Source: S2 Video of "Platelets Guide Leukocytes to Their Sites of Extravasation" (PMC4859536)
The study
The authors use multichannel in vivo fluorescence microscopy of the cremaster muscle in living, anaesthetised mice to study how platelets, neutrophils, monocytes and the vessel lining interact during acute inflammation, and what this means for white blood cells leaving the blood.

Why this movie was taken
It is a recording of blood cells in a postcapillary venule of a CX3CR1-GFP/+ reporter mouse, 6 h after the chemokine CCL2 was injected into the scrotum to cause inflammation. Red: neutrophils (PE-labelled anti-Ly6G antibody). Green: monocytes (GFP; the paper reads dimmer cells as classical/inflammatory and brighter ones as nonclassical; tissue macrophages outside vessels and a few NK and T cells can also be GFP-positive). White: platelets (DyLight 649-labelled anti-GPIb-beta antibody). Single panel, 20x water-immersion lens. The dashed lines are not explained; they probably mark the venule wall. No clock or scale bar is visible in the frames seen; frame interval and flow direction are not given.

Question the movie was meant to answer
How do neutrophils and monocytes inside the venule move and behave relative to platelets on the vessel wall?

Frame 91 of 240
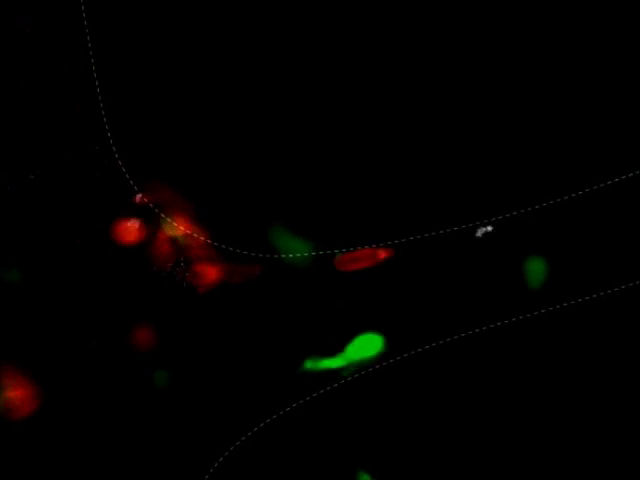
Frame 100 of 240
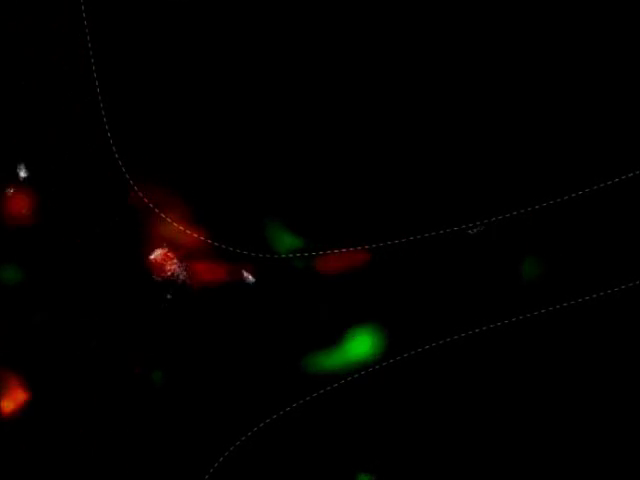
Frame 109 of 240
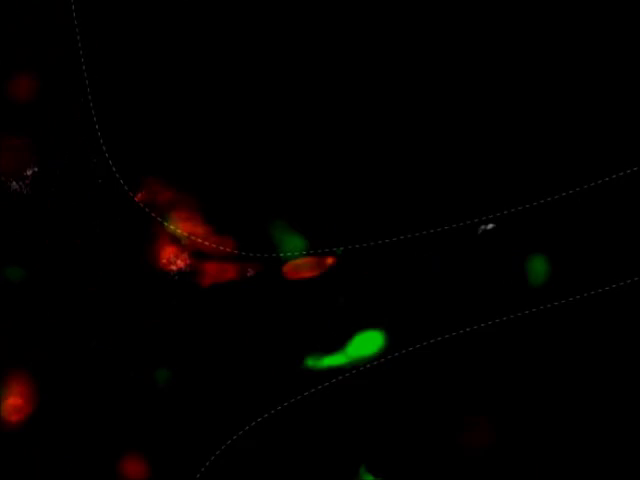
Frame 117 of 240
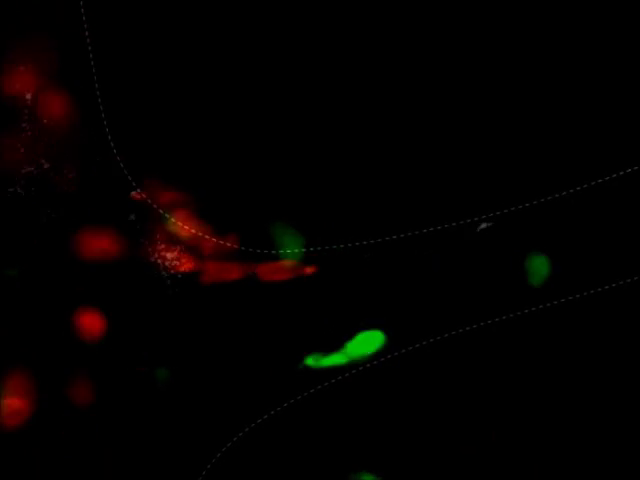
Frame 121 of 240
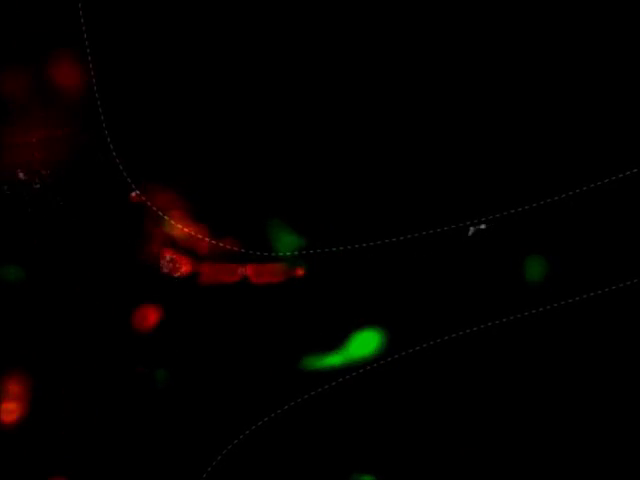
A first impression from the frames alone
A crawling neutrophil stops end-to-end behind a held neutrophil, with a lasting platelet spot at their contact. Frames: the cell crawls along the branch wall with a trailing Ly6G-rich knob and no visible platelets. It closes on the row by 117 and then makes no clear advance to 237. A small platelet spot sits at the contact and returns to the same place (121, 130, 149, 169, 183, 220, 237), fading with focus. A platelet clump was already at the held cell's tip at 100-108, before contact, so the crawler did not bring it. Known: the uropod is rich in PSGL-1, and activated platelets carry P-selectin and GPIb. Inference: platelets on the rear of one neutrophil may act as a docking point for the front of the next, building a chain along the wall. Simple obstruction remains equally possible.

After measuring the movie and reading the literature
Crawling neutrophil stops at a pre-existing platelet spot
In one event, a white blood cell crawling along a small inflamed vein stops behind another, at a spot where platelets had already been seen, much as the authors describe for this movie; what made it stop cannot be told.

What made this neutrophil stop cannot be told. The tests that would decide it (depth of the platelet spot, blocking, matched contacts without platelets) cannot be run on one widefield movie, and the one positional test that could be run did not separate the main readings.

The event itself is real: one crawler, one contact. A neutrophil enters the branch at frame 74, crawls towards the junction with a bright knob at its rear, and joins a row of parked neutrophils by about frames 117-121. Its rear advanced about 11 pixels per distinct image and then not at all over 25 distinct images from frame 134. The file holds only 54 distinct images of unknown spacing.

The platelet spot is real too. It is seen in 2 of 15 distinct images before the crawler enters, in four more images before contact, and in 12 of 29 from frame 117, always within about ten pixels then. So the crawler did not bring it. The site was not perfectly steady earlier: small platelet clusters also appeared elsewhere in frames 6 and 79. After contact the spot brightens with the junction platelets and fades as the neutrophils sharpen, and lies on average 12 pixels to the crawler's side of the dip between the cells. These favour platelets on the wall. Against that, in 6 of 6 pre-contact images the spot sits just inside the parked cell's tip, and the tip is as constant against the junction mesh as the spot is. Frame 181 is also blurred suitably but shows no spot above threshold, so focus is not the whole account.

Arrest at wall-bound platelets is therefore the leading reading at about even odds, helped by the paper's own counts: nearly all adherent platelets lie on endothelium, and about 84% of them touch neutrophils. Plain obstruction by the parked row remains close behind. A platelet bridge from one neutrophil's tip to the next is possible but only weakly indicated.

The source paper already reports the main event. The legend of this video says crawling cells arrest at sites of adherent platelets, and Fig 7A shows other examples. What is left over is the end-to-end pair, seen once here and in none of the three other movies opened, one of which is too crowded to score. A depth-resolved recording, with stall times compared across many contacts with and without platelets, would settle it.

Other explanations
Simple obstruction by the parked row, platelets incidental: about 35%. For: the crawler stops where the row begins. Nothing in this event counts against it.
Platelets on the parked cell's tip dock the next neutrophil: about 12%. For: spot at the tip in 6 of 6 pre-contact images. Against: after contact the spot lies 12 +/- 5 px to the crawler's side of the dip and brightens when neutrophils blur. Which end of the parked cell is its rear is not shown.
Display or focus artefact: about 3%. Repeated frames and focus explain much of the flicker, not one position in 12 independent images.

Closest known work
Nearest: PMC4859536 (source, opened): the same event, a crawling neutrophil arrested at adherent platelets, in the legend of this very video. Left over: only the end-to-end pair with the spot at its contact, n=1.
PMC6255980 (review, passages opened): secondary capture by adherent platelets through P-selectin and PSGL-1; concerns free-flowing neutrophils.
PMC10503216 (passages opened): exit hotspots for crawling neutrophils in culture; no platelet role in the passages read.
PMC5116072 and PMC2671458 (abstracts only): platelets bind intravascular neutrophils through P-selectin/PSGL-1; PSGL-1 with flotillins in the neutrophil uropod.
A report of neutrophils scanning for activated platelets is recalled from memory, not found in the searches: a lead only.

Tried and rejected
First kymograph and spot search used the wrong rows; repeated. Front-edge tracking failed once cells merged, so the rear was used. The gap estimate of a check locked onto wrong minima; a check replaced it. A check's boundary missed the dim tip before contact; a check measured the tip separately, though its half-maximum version is unstable at frames 109-113. A claim in my first draft that the spot's constancy favours the wall was weakened, because the tip is equally constant. The count of 12 of 25 in that draft was wrong: it is 10 of 25 from frame 134, 12 of 29 from 117. S4 could not be scored.

